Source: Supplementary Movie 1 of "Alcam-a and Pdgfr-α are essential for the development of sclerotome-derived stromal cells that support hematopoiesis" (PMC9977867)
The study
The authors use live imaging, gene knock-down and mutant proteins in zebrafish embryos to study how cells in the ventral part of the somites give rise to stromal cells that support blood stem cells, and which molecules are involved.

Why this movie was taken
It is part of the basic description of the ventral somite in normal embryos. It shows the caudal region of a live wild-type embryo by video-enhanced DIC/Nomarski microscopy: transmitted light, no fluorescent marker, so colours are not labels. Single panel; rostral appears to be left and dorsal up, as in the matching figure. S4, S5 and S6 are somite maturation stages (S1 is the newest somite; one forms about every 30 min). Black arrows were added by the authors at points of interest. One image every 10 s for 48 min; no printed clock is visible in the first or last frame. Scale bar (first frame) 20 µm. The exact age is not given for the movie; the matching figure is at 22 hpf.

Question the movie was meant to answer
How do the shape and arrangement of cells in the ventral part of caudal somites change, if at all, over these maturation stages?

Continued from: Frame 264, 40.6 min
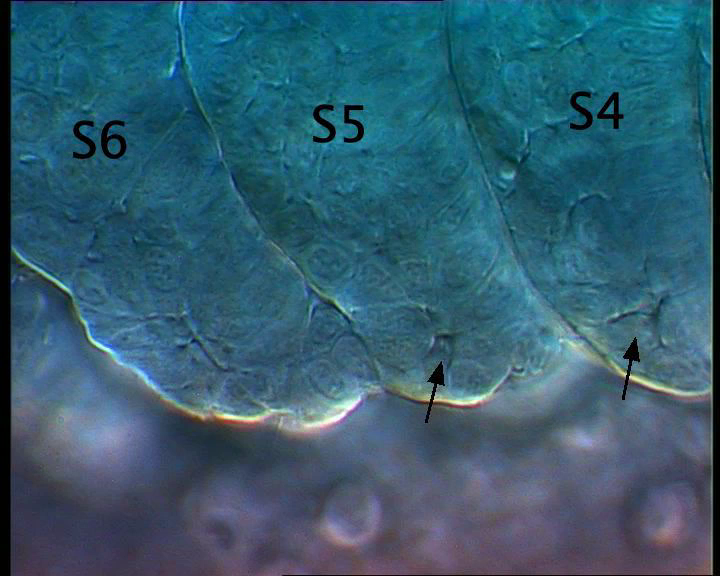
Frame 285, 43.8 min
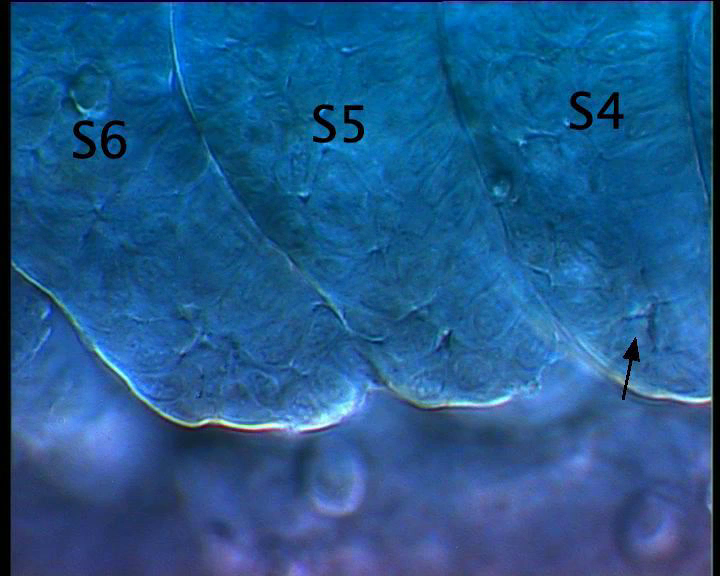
The ventral cells still hold together in closed somites while both S6 and S5 bleb. A smooth protrusion about 3.5 µm wide swells at the S6–S5 junction at 41.2 min, is fullest at 41.4–41.5 min and has almost gone by 42.0 min. A second, about 3 µm wide, rises from S5's caudal side at 41.1–41.5 min and shrinks by 41.8 min, next to smaller lobes at the corner. The focus is steady meanwhile, so these are real expansions and retractions. Blebs rising together in neighbouring somites may be chance or a shared trigger. By 42.8 min the S5 corner is a smooth curve, but the depth of view jumps just before. At 43.8 min it is finely lobed again while the adjoining ventral border stays sharp, so blebbing has probably resumed.

The S5 lumen looks compact by 42.3 min, with lines running from it around an oval cell on its rostral side and, ventrally, to the border between two cells. At the new depth it is a narrow upright slit. S4's gap also looks narrower. Both probably reflect different sections through persistent spaces rather than closure.

Under S6, the outside rounded cell lies abruptly nearer the somite after the same jump, so migration cannot be inferred.

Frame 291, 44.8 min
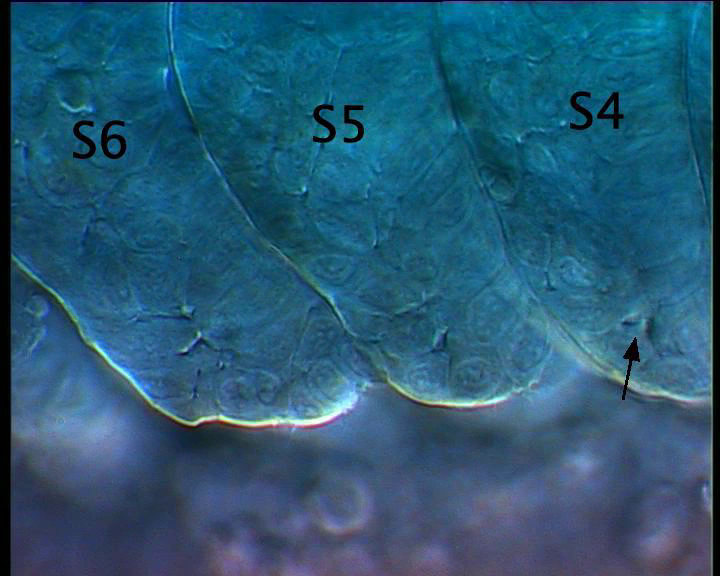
The ventral cells stay within closed somites, and this interval mainly shows how S5's border cells are built around the lumen. A thin contact still runs from the lumen straight to the ventral border, separating two nucleated cells that remain side by side. Each seems to span from the border to the lumen, an epithelial-like arrangement that fits a cluster organised around a central cavity, although polarity cannot be judged without markers. The lumen's change from a wedge to a small upright opening coincides with a depth shift at 44.6 min, so it is probably not active widening.

That depth also sharpens two neighbouring branched gaps in S6 and short slits between its border cells, above a shallow border notch. Probably the notch marks where adjoining cells meet rather than one detaching.

S5's caudal-ventral corner keeps fine, shifting lobes, consistent with continued blebbing. A small lobe at the S6–S5 junction shows at 44.0–44.3 min and then fades before the refocusing, so a small bleb is likely.

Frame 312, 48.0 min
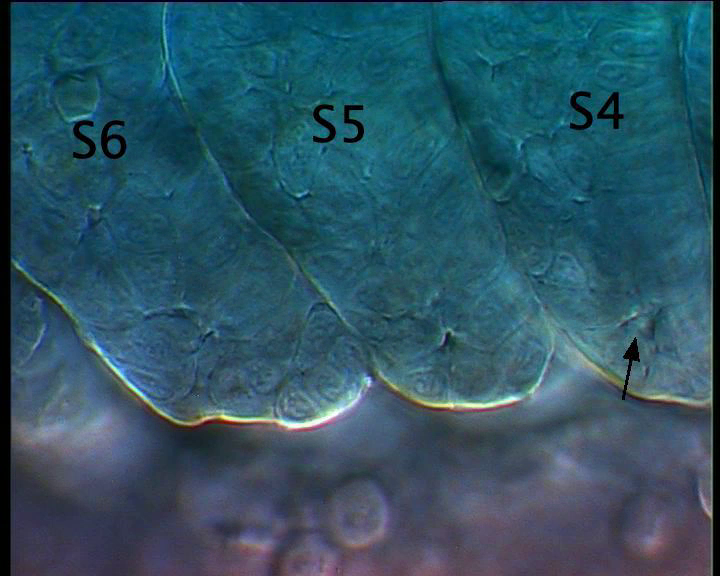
The ventral cells end the movie still enclosed in all three somites, grouped around persistent gaps. In S5, contact lines spread from a small three-cornered lumen between border cells, including a caudal line that outlines a cell at the corner. This rosette-like layout is what the authors describe as a cluster with a central lumen. The contact running from the lumen to the border fades around 46.6 min and is visible again by 47.8 min, so the two cells beside it have not fused or parted.

S5's caudal-ventral corner is lobed until about 45.8 min, then becomes a sharp curve. From 46.5 to 47.4 min one or two fine processes, about 2–3 µm long, project from the ventral border close to where that contact reaches it, and another shows at the corner around 46.9 min. They change shape between images and then disappear, probably filopodia probing the tissue below.

In S6, the wedge-shaped group is outlined again with at least two nucleated cells inside, its tip still at the S5 boundary, and a contact line arches over the rostral border cells. Over 48 minutes, ventral cells thus showed dynamic surfaces and probably shifting contacts, but no visible departure. Gaps at S4 through S6 give no clear evidence of stepwise widening, partly because focus varied.

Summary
The ventral somite cells stay enclosed in the mesoderm block that made them, grouped around small spaces, while their surfaces and contacts remain active. From other work, tail stromal cells derive from ventral sclerotome (PMC12425304), but none visibly leaves here. At 0 min, packed cells line smooth, convex ventral borders, and the arrows mark gaps where several cells meet, which the authors identify as the central lumens of forming clusters. Contacts above the border cells seem to lengthen and shorten (about 4–30 min), though focus shifts explain some of this. About twenty round protrusions swell and vanish from 4.2 min onward, mostly at caudal-ventral corners and within about a minute. The clearest, on S6 at 26.4 and 29.5 min and on S5 at 30.0 and 35.2 min, are 3–5 µm across and shrink while nearby tissue stays in focus, as expected of pressure-driven blebs pulled back by actomyosin. Re-centring at 35.7 min shows S4 already has a gap above its border cells. By 48 min, S5 cells surround a small three-cornered lumen, and S6's border cells are grouped beneath an arching contact line. All three somites remain closed.

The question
The movie answers this partly. Ventral cells at S4–S6 meet around persistent lumens above the border, a cluster or rosette with an epithelial-like look, clearest in S5 from 42 to 48 min. S4's gap (35.7, 40.6 min) suggests that clustering has begun by S4. The spaces are already present when each somite comes into view, so their opening was not seen. Contacts probably fluctuate, and S6's border cells look more distinctly grouped at 48 min than at 0 min, but the depth of view differs. I saw no departure and no stepwise widening with age. At one somite per 30 min, each block aged about 1.5 stages. Another movie from the same study, starting at 24 hpf, shows progenitors streaming ventrally from caudal somites over the following hours, so clustering probably precedes departure. Polarity and adhesion cannot be judged without markers.

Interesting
Blebs recur at caudal-ventral corners (S6 at 4.2, 10.6, 19.8, 26.4, 29.5 and 41.4 min; S5 at 7.7, 19.8, 30.0, 35.2 and 41.4 min). These corners may have weaker matrix or more contractile cells, perhaps preparing an exit site. I am confident of blebbing, but unsure of its cause or role. Membrane and myosin reporters, laminin staining and blebbistatin would test this.

The outlined wedge at S6's caudal-ventral corner recurs from about 9 min to 48 min, its tip at the S5 boundary. It holds at least two rounded, probably nucleated profiles, so it is probably a small group of cells. It could be a second progenitor cluster or ordinary border cells. I am moderately sure of its persistence and unsure of its fate; photoconversion and lineage tracing would decide.

Fine processes project from S6's ventral border at the start and from S5's at 46.5–47.4 min, near where a contact from the lumen meets the border. They may be filopodia with which clustered cells sample the tissue below before leaving. I am fairly sure of the processes and unsure of their purpose. Membrane-labelled progenitors followed until departure would test this, while extracellular dextran with ZO-1, aPKC and N-cadherin would show whether the lumens are sealed and apical.

